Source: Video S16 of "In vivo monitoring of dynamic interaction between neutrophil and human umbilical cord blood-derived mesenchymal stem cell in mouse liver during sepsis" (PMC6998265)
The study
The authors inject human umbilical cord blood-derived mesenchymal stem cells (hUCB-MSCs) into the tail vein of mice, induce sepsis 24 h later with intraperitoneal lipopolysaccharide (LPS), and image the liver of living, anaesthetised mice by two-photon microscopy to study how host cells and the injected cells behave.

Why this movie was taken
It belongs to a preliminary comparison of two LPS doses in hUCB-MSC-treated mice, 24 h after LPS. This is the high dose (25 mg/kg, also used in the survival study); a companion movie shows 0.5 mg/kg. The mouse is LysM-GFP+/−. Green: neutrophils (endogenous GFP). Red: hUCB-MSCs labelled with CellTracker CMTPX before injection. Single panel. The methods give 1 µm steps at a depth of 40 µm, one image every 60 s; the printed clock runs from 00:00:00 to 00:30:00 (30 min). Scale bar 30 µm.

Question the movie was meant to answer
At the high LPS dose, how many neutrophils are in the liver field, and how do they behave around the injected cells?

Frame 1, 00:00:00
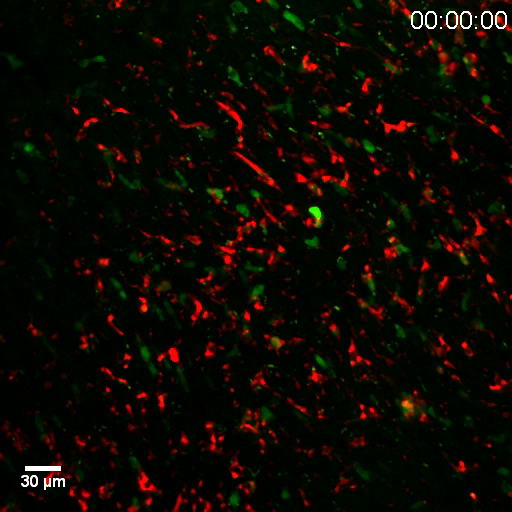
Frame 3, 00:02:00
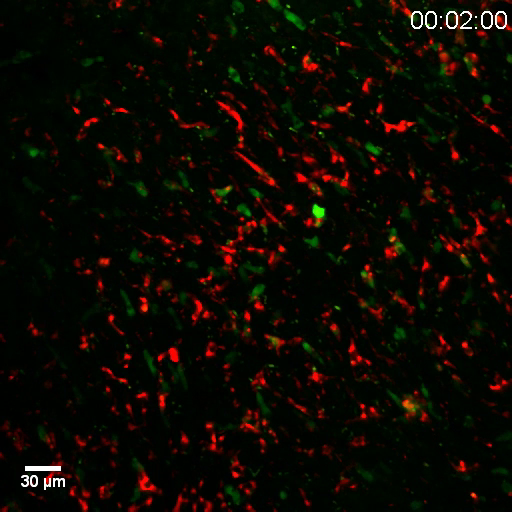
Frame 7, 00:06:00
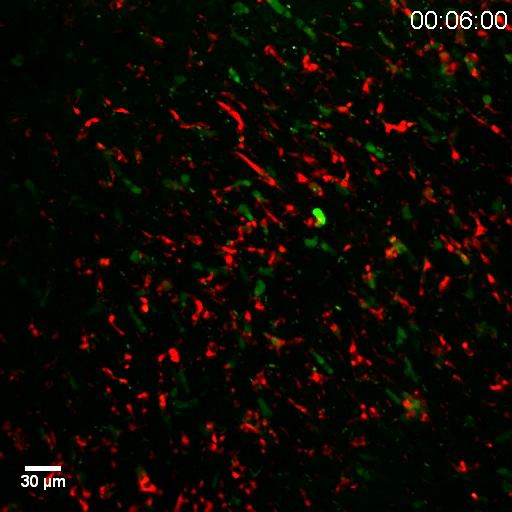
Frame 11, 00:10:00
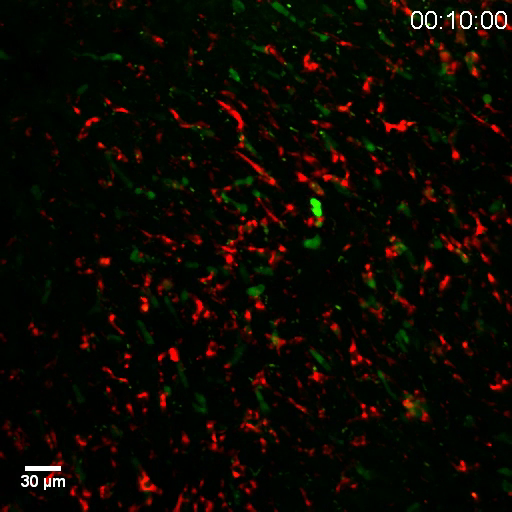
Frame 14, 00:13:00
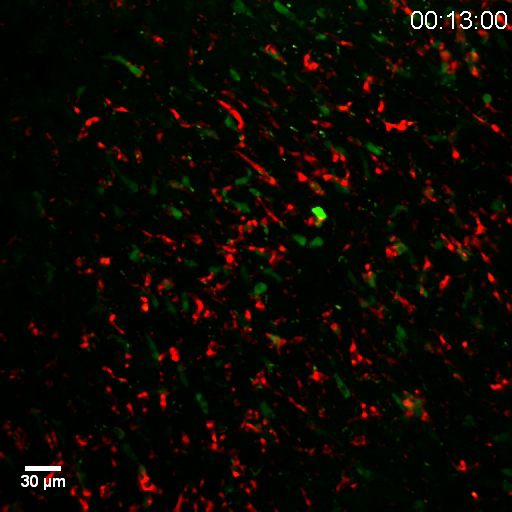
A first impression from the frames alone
The brightest neutrophil-like cell behaves as if tethered, repolarising repeatedly without leaving. Frames: it shuttles over, recoils from and returns to one CMTPX body for 30 min (shift away at 10 min, return at 13 min, dumbbell at 21 min, rear contact at 27-30 min), while other GFP cells crawl tens of micrometres. The mixed-label spot stays near the neighbour instead of travelling with the cell, which argues against wholesale uptake. Inference: the cell could be held by adhesion, anchored by partial ingestion, or trapped in a sinusoid. It is also the brightest cell in the field, so brightness and retention may share a cause such as activation state or depth, but this is one cell.

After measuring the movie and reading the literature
Bright neutrophil lingers beside stem-cell dye; others linger without
In the liver of a septic mouse, one very bright neutrophil-like cell kept changing shape beside the same speck of injected-cell dye for 30 minutes, but most other green cells that stayed in place as long touched no dye, so the speck need not be what holds it.

The observation holds; the explanation by tethering did not pass the test it needs. Across this movie and Videos S15 and S3, 5 of 17 confined, shape-changing cells touch dye for at least half their frames, against 23 of 84 other tracks (p = 1.0). Depth, vessels and adhesion molecules cannot be tested.

What is seen is one cell. After drift correction, the brightest GFP cell travels 81 um in 30 min yet ends 2.3 um from its start and is never more than 6.5 um from its mean position. It stretches away from a CMTPX cluster at 10 min, is back by 12-13 min, makes a dumbbell across it at 21 min and swings away at 26-30 min. Its outline touches the cluster in all 31 frames, in projection.

The first reader was right that this is not wholesale uptake. The spot with both labels stays put, has its own green signal when the cell is elsewhere, and no red body travels with the cell. It may be a host phagocyte holding stem-cell label, or autofluorescence; this is inferred. Its late loss of red is shared by other red bodies.

The contrast with crawling cells is weaker than stated. Six other shape-changing cells stay confined for at least 28 frames, and 4 of the 7 confined cells, counting the bright one, touch dye in 3% of frames or fewer. Three of the six were shown as image strips and hold their place. The LPS-only movie, without stem cells, has 15 tracks of this class. The cell's outlines, dropped at random, touch some red body in all 31 frames at 19% of positions.

Some results lean the other way. The bright cell moves more per minute than its confined neighbours yet does not leave. Steps are slightly shorter during contact in S15 and S3, though not here, and dwell is longer at dye in S15 only. The comparison cells are dimmer, and dim cells in this reporter may be monocytes or macrophages. In S6 one bright cell works along a red rod for about 27 minutes, then leaves with its red signal at bleed-through level.

The paper shows this cell in Fig. S2a but plots only a count; it describes approach, attempted phagocytosis and carriage elsewhere. Repeated contacts of granulocytes with infused MSCs were published for marrow in 2013, and neutrophil adhesion in endotoxaemic sinusoids is established. Ordinary arrest beside dye is most likely (65%); specific holding remains possible (20%).

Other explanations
Causes of staying, exclusive of one another: ordinary arrest 65%, 1 = 20%, 2 = 10%, other 5%. Rivals 3 and 4 concern depth and identity and may hold alongside these.
1. Held by adhesion to the CMTPX body or its host cell (20%). For: contact in 31/31 frames, repeated returns, slightly shorter steps during contact in two movies, one similar bright cell in S6. Against: confined cells are no more often at dye (5/17 vs 23/84), and confinement occurs without MSCs.
2. Attempted or partial phagocytosis (10%). For: the authors read similar contacts this way; yellow overlap at frames 22-27. Against: the red does not move or travel, and its loss matches the field.
3. Cell and body at different depths (about 15%). For: no z-series; chance contact 19%. Cannot be excluded.
4. Not a neutrophil, or two overlapping cells (about 5%). Half-max area 71-81 um2 against 51-60 in a dim neighbour, but saturation inflates it. High LysM-GFP favours a neutrophil; dim cells may be monocytes or macrophages (PMC7527534) or deeper, which weakens them as controls.
5. Drift, repeated frames or bleaching as the cause: tested and rejected.

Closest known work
Nearest: PMC3625565 (opened). Two-photon imaging of LysM-GFP granulocytes and infused human MSCs in calvarial marrow after LPS; repeated contacts, many MSCs intact, some fragmented and engulfed. Same class; differs in organ and, in the passages read, gives no single-cell dwell. Left as new: only a single-cell liver example of long dwell without visible uptake, plus the count that confined cells are not enriched at dye.
PMC6998265 (source, opened): contact, attempted phagocytosis and carriage; no dwell or repolarisation data.
PMC4330908 (opened): review; CD44-hyaluronan supports neutrophil adhesion, spreading and crawling in endotoxaemic sinusoids. Explains retention without MSCs.
PMC7527534 (opened): liver imaging review; GFP-high LysM cells are almost all neutrophils, GFP-low are macrophages and monocytes; arrested iNKT cells scan with pseudopods ("pirouetting"), a similar motion in another cell.
PMC3458305 (opened): no viable MSCs recovered beyond lung; liver label may be debris or phagocytosed material.
PMC10897202 (opened): neutrophil and Kupffer-cell interactions in endotoxaemic sinusoids; no MSCs.

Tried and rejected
Enrichment of confined cells at dye: none (5/17 vs 23/84, p = 1.0). Digestion: red loss matches other bodies. Carriage: no red body moves with the cell. Rhythmic probing: none evident. Brightness predicting confinement: Spearman of brightness against rms is -0.36 here (p = 0.31), +0.33 in S15 (p = 0.08), +0.26 in S3 (p = 0.37). Drift as the cause: corrected. The first detection used the wrong window and returned nothing; redone. Tracker limits: tracks break, passing cells merge with residents, and S2 used a higher threshold and has no MSC dye, so it enters no contact count; counts are not rates. Requiring at least 25 frames selects slow cells. Red bodies are defined on the time-median above 80, so moving dye is missed. The random-position test ignores sinusoids.

